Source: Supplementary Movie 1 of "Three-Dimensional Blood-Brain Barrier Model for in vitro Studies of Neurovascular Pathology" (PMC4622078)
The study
The authors line a microfluidic compartment with rat brain endothelial cells (RBE4 line) to model the blood-brain barrier, without flow, and test how it handles dye, immune cells, an inflammatory signal and ischaemia-like conditions.

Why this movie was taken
It is part of the neutrophil transmigration test, in the condition with an RBE4 layer and chemoattractant. The left ("blood") compartment holds RBE4 cells (red, PKH26 membrane dye) and freshly isolated human neutrophils (label NF, green, PKH2 membrane dye). The horizontal lines in the middle mark an array of collagen-filled migration channels. The right compartment (label IL8) received interleukin-8, 100 nM, incubated for 2 h beforehand to set up a gradient; neutrophils were loaded about 10 min before imaging. Fluorescence is overlaid on a transmitted-light view. The printed clock runs from 0 to 120 min over 61 frames, so about 2 min apart. A scale bar is drawn, but its length is not stated for the movie.

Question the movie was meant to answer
With an endothelial layer present and IL-8 on the far side, how do the neutrophils behave, and where are they over time?

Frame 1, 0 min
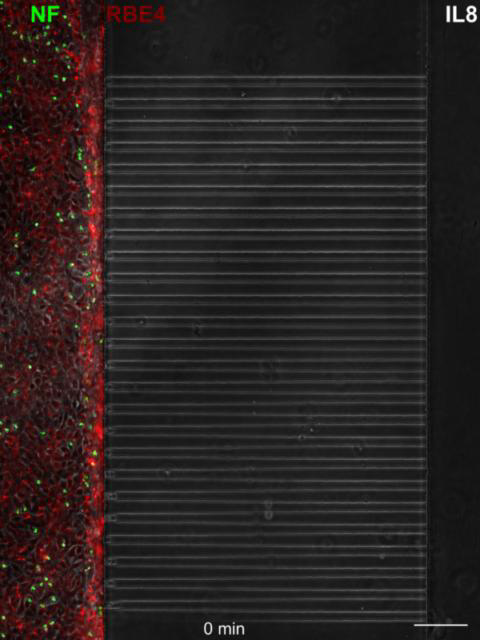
The RBE4 cells form the endothelial side of a model blood-brain barrier. They tile the floor of the blood compartment as a closely packed sheet, and their PKH26 signal is strongest at the wall facing the collagen channels, probably because cells climbing that wall are seen edge-on and their membranes add up. To leave, a neutrophil must pass this lining and then crawl through collagen toward the IL-8 compartment.

In vessels, neutrophils sense IL-8 through CXCR1 and CXCR2, which polarises their actin and activates β2 integrins; they then grip endothelial ICAM-1 and squeeze between or through the cells. Here there is no flow to drive capture and rolling, so they settle onto the layer and must crawl. The test is whether the IL-8 gradient, which is not itself visible, draws human neutrophils across a rat endothelium.

At clock 0, about 10 minutes after loading, the PKH2-labelled neutrophils are still on the blood side. They are mostly compact and scattered singly or in small groups over the sheet, with some already beside the channel-facing wall. That could be early attraction or simply where they landed; one frame cannot separate these. I see no labelled neutrophil inside the channels, so migration through the collagen has yet to begin.

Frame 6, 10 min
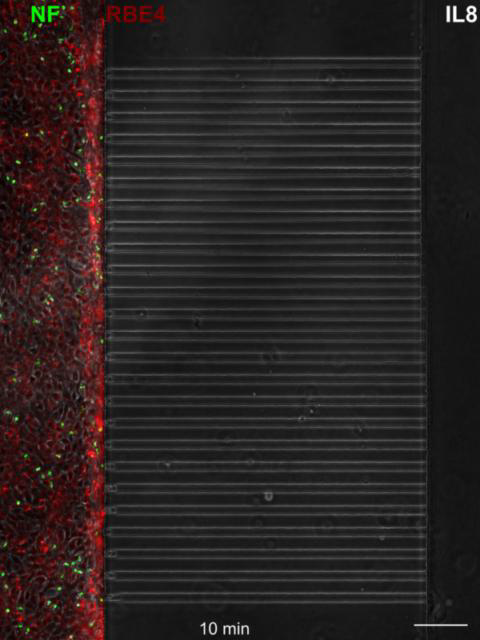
The neutrophils are actively crawling over the endothelium. With no flow to carry them, individual cells change places between successive two-minute frames, typically by about a third of the spacing between channels, while the RBE4 sheet keeps its pattern, so they are gripping and releasing the surface rather than sitting where they settled. Rapid actin protrusion at the front and myosin-driven retraction at the rear probably power this.

All along the channel-facing wall, neutrophils have moved through the PKH26-rich lining to its outer edge, by the channel mouths: about 3 lay there at the start and about 13 do now, while the number a little farther back is nearly unchanged. This fits early attraction by IL-8, but well over half the cells remain spread over the sheet, and random crawling that stalls at a wall could look similar. Overlap with PKH26 cannot tell whether a cell is on, within or beneath the lining.

I see no neutrophil inside the collagen. The channel array's displacement is an image-alignment shift, not tissue movement.

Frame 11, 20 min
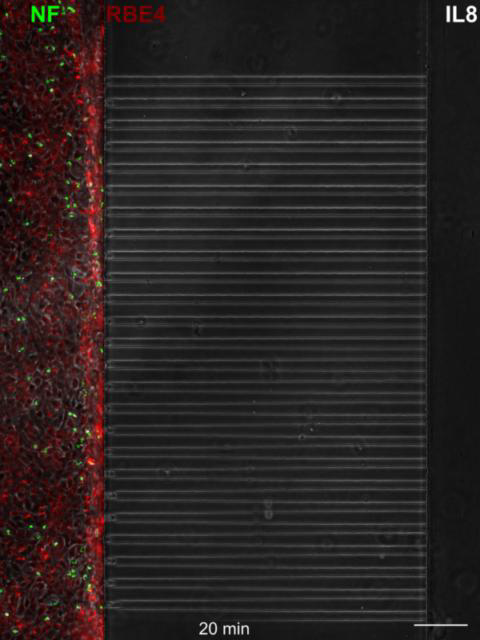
The neutrophils keep crawling, and local groups now form in the strip of endothelium just before the channel-facing lining, in the upper third and toward the lower end of the compartment. The total near the wall has not grown since 10 minutes, however: about two-fifths of the neutrophils lie in the quarter of the sheet nearest the channels, against about a quarter expected from an even spread. The cells' average step over this interval is only weakly toward the wall, so chemotaxis toward IL-8, if present, is modest, and local crowding or chance could explain the groups.

The outer edge of the lining still holds about ten neutrophils, and I see none in the collagen. Reaching the channel mouths is therefore not the same as entering. Some edge cells creep sideways along the wall while others stay put. In mouse vessels, neutrophils use the integrin Mac-1 to crawl to a junction suitable for emigration [PMC3603207], and a similar search may be delaying them here. They could instead be past the endothelium and held up at the collagen. The PKH26 pattern of the RBE4 layer is largely unchanged, with no obvious gap opening in it.

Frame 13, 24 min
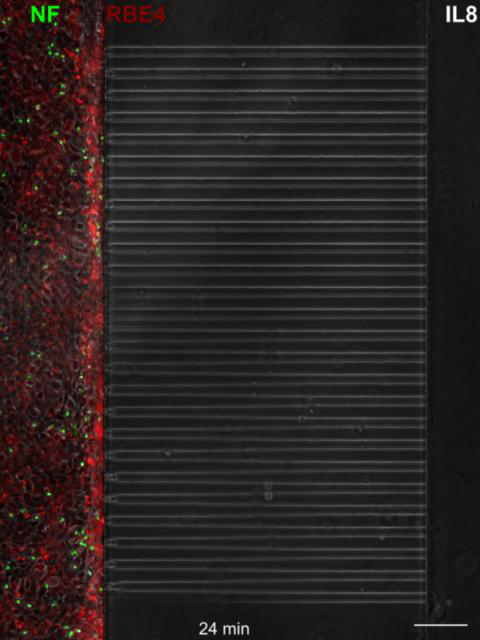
The neutrophils are still searching the endothelial surface rather than streaming toward IL-8. Once the whole-field displacement is allowed for, the group just before the lining in the upper third has already loosened to about half its members, while the one toward the lower end persists and its cells rearrange over two-minute steps. About ten neutrophils remain at the outer edge by the channel mouths, many others stay well back on the sheet, and the bias toward the wall is no stronger than at 20 minutes.

I see no neutrophil inside the collagen. In other systems, crossing endothelium takes only minutes once a cell commits, so the wait, now about 34 minutes after loading, probably lies in finding a permissive site or entering the matrix. A gradient too shallow on the blood side to steer distant cells would also fit.

The fainter neutrophils midway along the wall coincide with misaligned image tiles, so they are not evidence that cells left. The PKH26 view of the RBE4 layer has not been renewed since 20 minutes and is displaced along the wall relative to the neutrophils, so it cannot show whether a gap has opened meanwhile.

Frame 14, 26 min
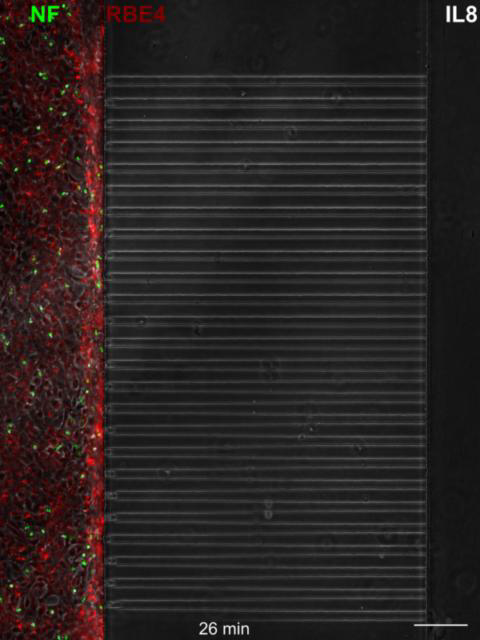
The neutrophils remain in the search phase: they crawl over the endothelium without a detectable net advance toward IL-8 in these two minutes. Allowing for the whole-field displacement, the group just before the lining toward the lower end persists with small rearrangements among its members, and about half a dozen neutrophils remain in the lining of the upper third. Several neutrophils still sit at the outer edge by the channel mouths, some at nearly the same place along the wall since the first ten minutes, so these cells are probably held up there, either by the endothelium or at the collagen entrance.

Midway along the compartment, PKH2-labelled cells are distinct again, which supports the earlier reading that their fading was optical and not departure.

The collagen still holds no labelled neutrophil. The small unlabelled marks in the channels shift together with the channel walls, so they are fixed features rather than migrating cells. The PKH26 view of the RBE4 layer is still the one taken at 20 minutes, so a new gap cannot be judged here.

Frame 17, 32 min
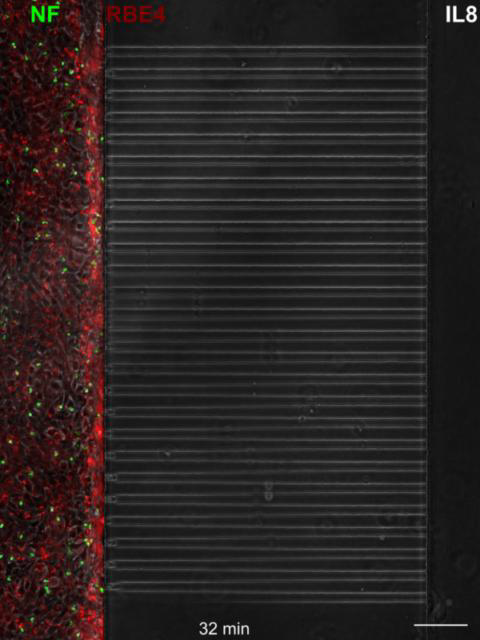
Neutrophils at the barrier now show two behaviours: some stay parked at the channel mouths while others walk along the wall. Relative to the channel array, one PKH2-labelled cell at the outer edge in the upper third and another nearer the middle have held nearly the same positions for six minutes, the second since the start. Between them, cells that had been parked since the first ten minutes break away at about 28 minutes and crawl sideways along the lining, about half a channel spacing by now. Being held up is therefore reversible, and the sideways walk looks more like a search for an opening than passive trapping. Tight endothelial contacts, or collagen they have not pushed a front into, could impose the wait.

Saturated sensing could also contribute: if much of the 100 nM source reaches the mouths, the cells may be activated but poorly guided. In microfluidic mazes, human neutrophils wandered with low directionality in IL-8 gradients [PMC5789854], so weak steering is plausible here.

Toward the upper end, a loose group now lies perhaps slightly nearer the lining, but this is hardly beyond ordinary rearrangement. The collagen still contains no labelled neutrophil about 42 minutes after loading. The PKH26 overlay is displaced along the wall here, so I cannot match these cells to features of the RBE4 lining.

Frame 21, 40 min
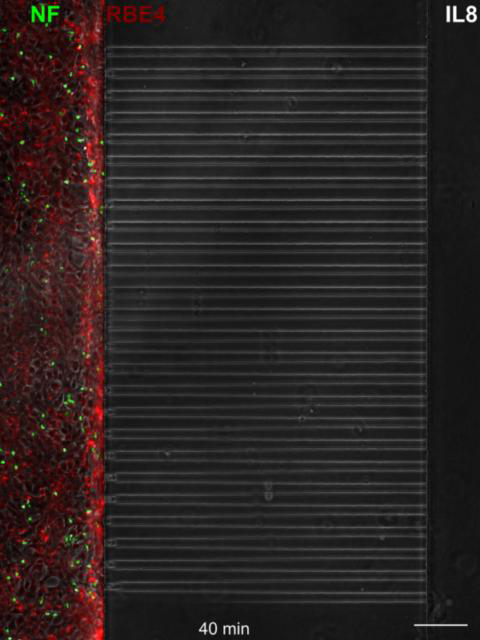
The neutrophils form brief local groups on the endothelium instead of advancing evenly toward IL-8. In the lower half of the compartment, about five PKH2-labelled cells that were loosely spread at 36 minutes draw together within two to four minutes into a tight knot a little back from the PKH26-rich lining. The patch nearer the lower end is older: it has been there since about 10 minutes, and its members keep exchanging places, so the cells are still motile.

Convergence on a spot short of the wall is not what an IL-8 gradient alone predicts. In swarming neutrophils, leukotriene B4 recruits others [PMC7372224]; something similar may be happening here. However, across the whole sheet the neutrophils are no more clustered than randomly placed cells at the same distances from the wall, so chance encounters are enough to explain a single knot. A locally sticky or permissive patch of RBE4 cells would better fit the long-lived lower patch.

In the upper third, neutrophils remain in the lining, with a few at its outer edge, and the cells seen walking along the wall have moved on to other channel mouths. I see none in the collagen about 50 minutes after loading, and no clear new gap in the RBE4 layer.

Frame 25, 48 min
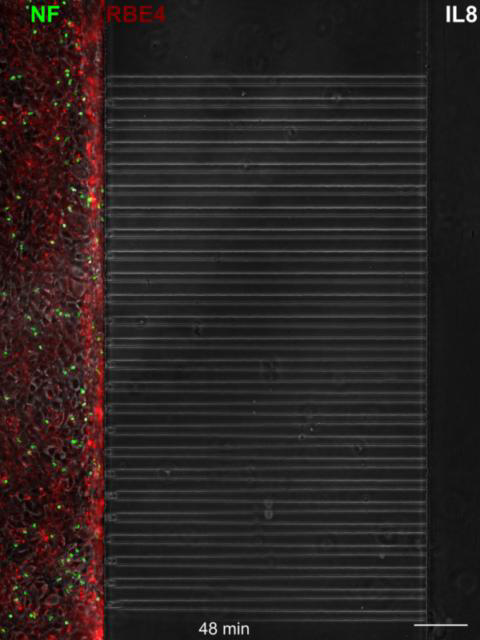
The two neutrophil groups have diverged, showing that these clusters remain dynamic. The tight knot loosens by about 44 minutes, and its PKH2-labelled cells are now spread over the nearby endothelium. The patch nearer the lower end persists and becomes broader, from about 5 to 10 or more cells, still short of the PKH26-rich lining. In other tissues, small neutrophil swarms also dissolve while some recruit more cells through leukotriene B4. That could explain this difference, but so could chance encounters or a locally sticky RBE4 patch. The knot's rapid dispersal weakens the case for mutual recruitment.

In the upper third, neutrophils are now packing together against the lining. At its outer edge the cast has changed: two cells that had sat near the same channel mouths for about 20 to 40 minutes have moved off or out of view, while a few others, nearer the middle, still hold their places. The hold at the wall is therefore long for some cells but not permanent, which argues against simple trapping.

About 58 minutes after loading, I see none in the collagen. The PKH26 view dates from 40 minutes and is displaced along the wall, so the RBE4 layer cannot be checked for gaps at this moment.

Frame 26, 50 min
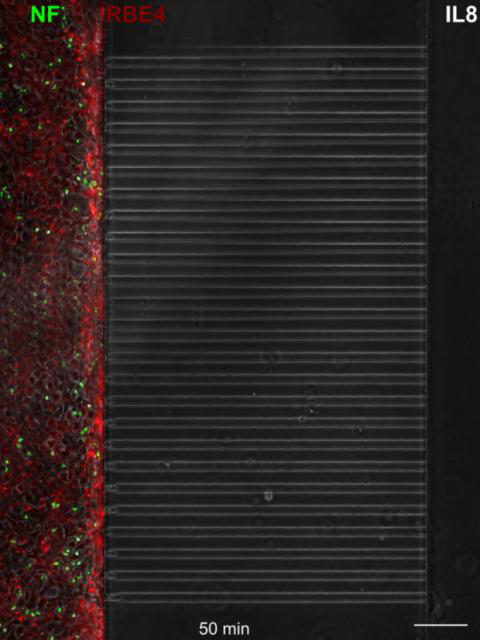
The neutrophils are still crawling locally, with no collective move toward IL-8 in these two minutes, but in the upper third they now crowd tightly against the lining. About eight cells lie in a short stretch of wall, up from about four at 40 minutes, and reach from the edge of the sheet to the channel mouths. This is the densest gathering yet at the barrier itself. It could be a stretch where IL-8 leaks through or the RBE4 junctions are more permissive, or a small self-recruiting group; with so few cells, chance remains possible.

The patch near the lower end persists just short of the PKH26-rich lining, with its members rearranged, so cells linger there without locking together. Just above it, one or two neutrophils appear to have stepped closer to the lining, or into it, and a tight pair has formed farther back. Identity is uncertain at this interval, and steps in different directions are what a biased random walk would produce. The loss of PKH2-labelled cells midway along the compartment coincides with misaligned, blended image tiles and should not be read as departure.

An hour after loading, even beneath the crowded stretch, I see no labelled neutrophil in the collagen, and no clear new gap in the RBE4 layer.

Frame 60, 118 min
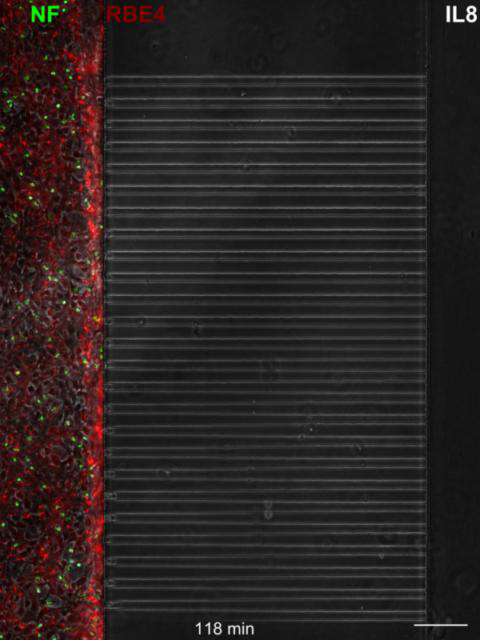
The neutrophils have lost most of their bias toward the barrier without crossing it. The crowd against the upper-third lining disperses between about 52 and 68 minutes, and from about 80 minutes that stretch holds only two or three cells. The middle and lower parts do not thin. Overall, the number of PKH2-labelled cells near the wall stays at about 30, but the number farther back grows from about 55 at 40 minutes to about 70, so the near-wall share falls from two-fifths to about 30%, close to an even spread. More cells settling or drifting in from outside the view probably adds to the sheet; retreat cannot be confirmed because paths were not followed throughout.

The neutrophils have not tired: their two-minute steps are about as long as in the first half hour. At the outer edge some creep along the wall past several channel mouths, at least one wanders back and forth, and a position near the middle stays occupied almost throughout. This is patrolling, not invasion: the collagen holds no labelled neutrophil at any time up to 118 minutes, about 128 after loading.

Guidance has probably weakened. Without flow, IL-8 may have spread and flattened its gradient, and human neutrophils internalise CXCR1 and CXCR2 from about 10 nM IL-8 [PMC6321254]. The RBE4 lining remains continuous, with no obvious gap, but this movie alone cannot separate an endothelial block from a collagen block.

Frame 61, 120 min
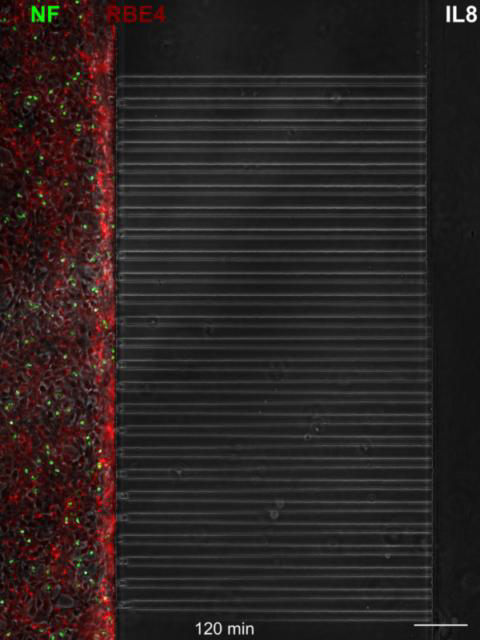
The neutrophils end the recording still motile but still on the blood side. After allowing for the field displacement, PKH2-labelled cells across the sheet have moved in two minutes by about as much as they did at the start, while roughly one in six has barely moved. About 130 minutes after loading, loss of motility therefore cannot explain the lack of crossing. A few neutrophils still hold their places at the lining's outer edge, so retention there is reversible for some cells and persistent for others.

I see no labelled neutrophil in the collagen, and the RBE4 lining shows no obvious new gap. The endothelium probably restrains crossing, perhaps through tight junctions, limited adhesion-molecule display without inflammatory priming, or imperfect pairing of human integrins with rat ligands. The study's companion recordings support this. Without endothelium, neutrophils are already in the channels at 1 min and several reach the IL-8 end by about 20 min. With human umbilical vein endothelium, neutrophils pass the lining and enter a channel between 16 and 28 min. Channel resistance or a lack of response to IL-8 is therefore unlikely to be the whole cause, although these are separate runs and the gradient behind an RBE4 layer may differ.

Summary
The RBE4 cells form a static model of brain endothelium. Neutrophils sensing IL-8 must crawl over this layer, pass it and then invade collagen. From 0 to 10 min the PKH2-labelled neutrophils were already crawling, so motility did not need flow, and the number at the lining's outer edge, by the channel mouths, rose from about 3 to about 13. From 10 to 48 min about two-fifths of the cells lay in the quarter of the sheet nearest the channels, a modest bias with no further gain. Some edge cells stayed parked for 20 min or more; others broke away, as at 28 min, and crawled sideways along the wall. A knot formed on the sheet at 36–40 min and loosened by 44 min, while a patch toward the lower end, present since about 10 min, broadened by 48 min. Around 50 min about eight cells crowded against the upper-third lining; they dispersed by about 68 min. By 118–120 min the bias had fallen almost to an even spread, mainly because more neutrophils occupied the rest of the sheet, yet they moved as fast as before. None was detected inside the collagen in any of the 61 frames. The RBE4 layer showed no obvious gap, although its PKH26 view is renewed only about every 10 min.

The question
The movie clearly shows where the neutrophils are: on the blood side throughout, motile, with a modest, temporary bias toward the lining (compare 0, 10, 40 and 118 min). They patrol the channel mouths without entering, so migration toward IL-8 through the collagen was not detected. It does not by itself show why. The study's companion movies help: without endothelium, neutrophils travel most of the channel length in about 15 min, and with human umbilical vein endothelium they enter a channel by about 18–28 min. This makes the RBE4 layer the likeliest restraint. The overlay cannot tell whether edge cells have crossed the endothelium, and the gradient is invisible. RBE4 without IL-8, not shown here, is needed to judge how much of the early bias is chemotaxis.

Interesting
1. Neutrophils patrol the barrier: some park at the channel mouths and others walk along the wall. I am fairly sure of the behaviour, not of its cause. They may be seeking an open junction or have stalled at the collagen entrance. Confocal z-stacks with junction and basement-membrane staining would locate them, and blocking Mac-1, which guides such crawling in mouse vessels [PMC3603207], would test the search.

2. The bias toward the wall fades after about 50 min while motility persists. The gradient may flatten, CXCR1/CXCR2 may internalise [PMC6321254], or neutrophils may simply disperse in IL-8, as in mazes [PMC5789854]. I am fairly sure of the falling share, less of true retreat, because the number near the wall hardly changed. Continuous tracking, a fluorescent tracer of IL-8's size and replenished IL-8 would separate these.

3. Local knots form and dissolve (36–44 min), and a crowd briefly presses on one stretch of lining (50 min). Overall clustering is no greater than chance, so my confidence in mutual recruitment is low. Blocking BLT1 and mapping ICAM-1 and junction quality at the favoured spots would test it.

